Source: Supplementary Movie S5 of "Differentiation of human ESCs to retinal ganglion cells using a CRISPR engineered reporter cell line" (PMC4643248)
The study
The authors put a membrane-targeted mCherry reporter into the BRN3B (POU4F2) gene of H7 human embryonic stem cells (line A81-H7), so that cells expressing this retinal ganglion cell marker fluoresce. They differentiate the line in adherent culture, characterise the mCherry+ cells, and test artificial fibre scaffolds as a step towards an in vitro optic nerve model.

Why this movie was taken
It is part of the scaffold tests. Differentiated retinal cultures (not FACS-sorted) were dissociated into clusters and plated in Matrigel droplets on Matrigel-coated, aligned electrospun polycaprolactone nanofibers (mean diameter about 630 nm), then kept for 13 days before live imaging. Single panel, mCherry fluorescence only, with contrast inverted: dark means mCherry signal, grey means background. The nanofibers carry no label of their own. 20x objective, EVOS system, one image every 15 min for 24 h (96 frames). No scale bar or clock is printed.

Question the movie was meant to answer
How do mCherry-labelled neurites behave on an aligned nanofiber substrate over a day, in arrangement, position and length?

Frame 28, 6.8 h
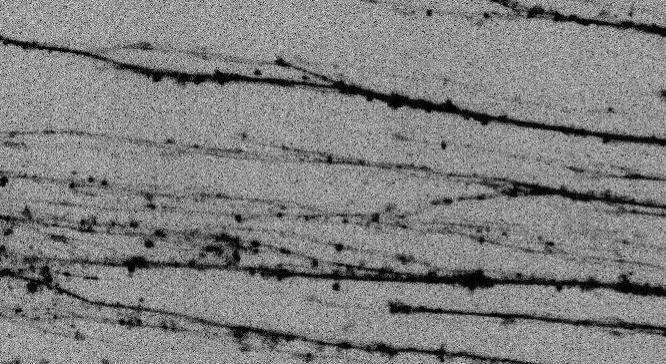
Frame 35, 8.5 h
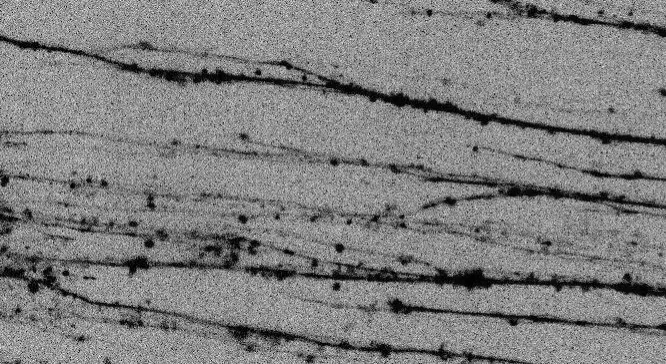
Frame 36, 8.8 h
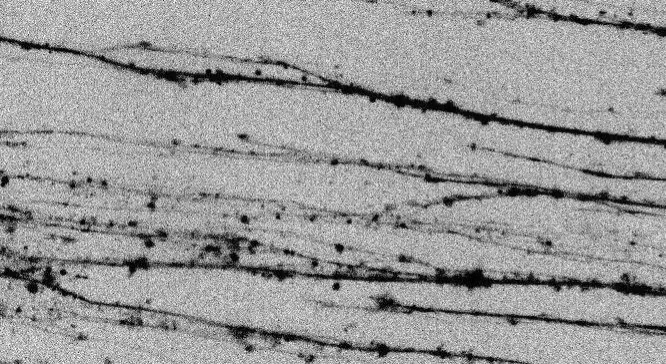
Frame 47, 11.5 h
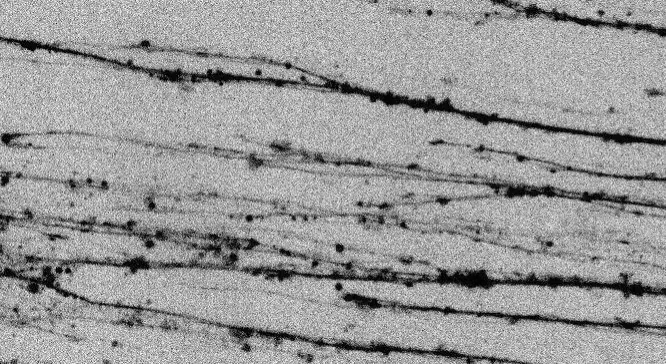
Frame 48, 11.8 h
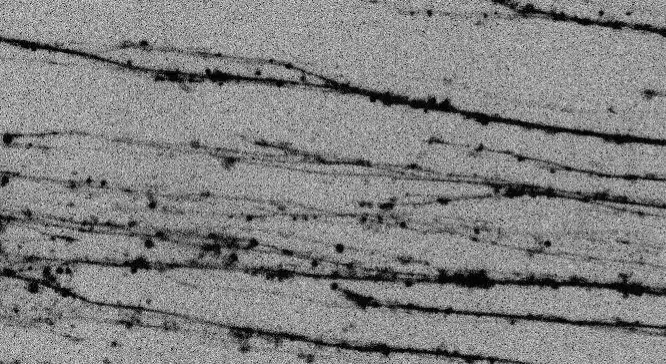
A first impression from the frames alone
A dot tethered to a growing neurite moves back and forth and may act as a natural force sensor. Seen: the dot creeps only slightly until about 7.2 h. It then jumps back toward the neurite's base by about 5% of the field by 8.0 h, when the fine front is lost, and a very straight thin line joins it to the neurite. It drifts slowly forward until about 9.5 h as the front advances again. By 10.8 h the main knob lies farther back, as the front withdraws again, and it then creeps forward slightly until about 18 h. The round dot above the thick lower bundle hardly moves from 8 to 14 h, so drift does not explain this. Inference: the dot is loosely attached debris or a varicosity, loaded slowly and released when adhesions fail, so it reports tension in one axon. Caveat: two knobs are present at 10.8 h, so the second backward step could be an identity swap. The 7.2 to 8.0 h jump is the firm part.

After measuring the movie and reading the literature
Growing nerve tip catches and drags a speck
A bright speck lying on the dish began a lasting move when a growing human nerve fibre reached it, and it was then pulled towards the fibre's base in three of six withdrawals of the tip but hardly ever followed the tip forward, so it marks some pulling events and does not measure force.

A small mCherry-positive dot lies alone between two bundles at x = 425-430 px. It stays there until frame 23, apart from one brief shift in frame 16 with no neurite near, which shows it is loosely held. A thin, fast neurite front then approaches. At frame 24 (5.75 h) the front is 4 px away and the dot moves 7.5 px towards the neurite's base; by the next frame it lies 7 px sideways, on the neurite's line. The dot is therefore most likely a foreign particle picked up by the growth cone, not a swelling of this axon. Its identity and its attachment are inferred.

The reported jump is real. Between 7.25 and 7.5 h the dot moves 25 px, and by 7.75 h 33.5 px, 5% of the field. In the same 15 min the front, 87 px ahead of the dot, is lost, and the line joining dot and shaft brightens about threefold. Fourteen fixed dots show no common shift. A smaller cycle was missed: at frame 27 front and dot both go back (29 and 16 px), at frame 28 both go forward (30 and 7 px). The second backward step, frames 41-44, is probably the same dot, but a swelling merges with it for one frame.

Does it report tension? Only weakly. The dot moves back by more than 5 px in 3 of 6 withdrawals and forward in 1 of 10 advances. Steps correlate (rho 0.64, n = 18, p = 0.002), but the result leans on a few intervals: without frames 27, 28 and 31 it is 0.38, p = 0.09, and a test that keeps serial order gives p = 0.056, its floor. From frame 39 there is no relation, and after frame 60 the dot stands still. Slow loading was not seen. It marks some pulling events: the neurite shortens and takes an attached particle along. Contraction as the cause was not tested.

A second round dot vanishes after another growth cone touches it; a faint spot on the first track was passed untouched. That is one clear capture, one possible and one negative. The other movies opened could not test it.

The paper's passages, Figure 7 and Figure S9 show nothing of this. Beads pulled rearward by growth cones, and beads as markers of axon movement, are established. This is a natural instance of a known kind, useful as a prompt to add beads to fibres and image every few seconds.

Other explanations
1. Varicosity or organelle in this axon, about 8%: against, isolated while the front is more than 25 px away and then shifted sideways onto the line. An older axon too dim to see could carry it.
2. Stage drift or whole-fibre movement, under 3%: against, fixed dots do not share the step. The same-track spot is only a control up to frame 30, since the neurite overlies it afterwards.
3. Identity swap at the main jump, about 5%: against, one dot before and after, similar signal, old place empty. At frames 41-44 about 20%, because of the merging swelling.
4. Retrograde surface transport on actin flow instead of shortening of the neurite, about 10% as sole cause: fits frames 24-25, when the dot goes back while the front goes forward; it fits the one-interval jump with front loss less well. Both may act.
5. Loose particle moving on its own, coupled by chance: the frame 16 shift shows it can move alone, and the correlation fades when three intervals are removed. The front loss, new line and 25 px step in one interval still argue against it.

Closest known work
Nearest: PMC3765355 (opened, passages). apCAM-coated beads on Aplysia growth cones couple intermittently and elastically to retrograde actin flow and jump towards the central domain on escape from the trap. Same: surface particle pulled towards the base in steps. Differs: coated beads, optical trap, second-scale imaging, calibrated force.
PMC6275320 (review, opened, passages): beads bound outside axons tracked as markers of bulk axon movement (Lamoureux 2010, cited there), and retraction when axonal contraction exceeds that of the growth cone. Same: attached particle as marker of axon movement. Differs: deliberate beads, forward flow.
PMC5299216 (opened, passages): surface beads move with actin flow on fibroblast lamellipodia. Differs: not neurons.
PMC4624864 (opened, passages): traction and tension fluctuations in DRG axons. Differs: calibrated, no particle.
PMC5741660 (abstract only): growth-cone retraction during actin waves, myosin II dependent.
Left as new: only that stray mCherry+ debris served as such a marker on human stem-cell-derived neurites on nanofibers; no paper returned by the searches reports that.

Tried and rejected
Drift or fibre shift (rejected). Continuous tension sensor (rejected: 3 of 6 withdrawals, 1 of 10 advances, no coupling after frame 39). Slow loading before the jump (not seen). A second faint dot near (396,148) that seemed to move towards the base: tracking lost it, not used. Some automatic control tracks jumped onto bundles and were dropped. The automatic front in frames 18-24 had picked up the dot; repeated with the dot masked. Frames 32-37, where front and dot cannot be separated, were left out of the correlation. Of 31 isolated blobs, 12 left their place at some time, mostly for unchecked reasons, so loss alone is not evidence of capture. S3 sampled for a particle dragged by a tip: none clear.

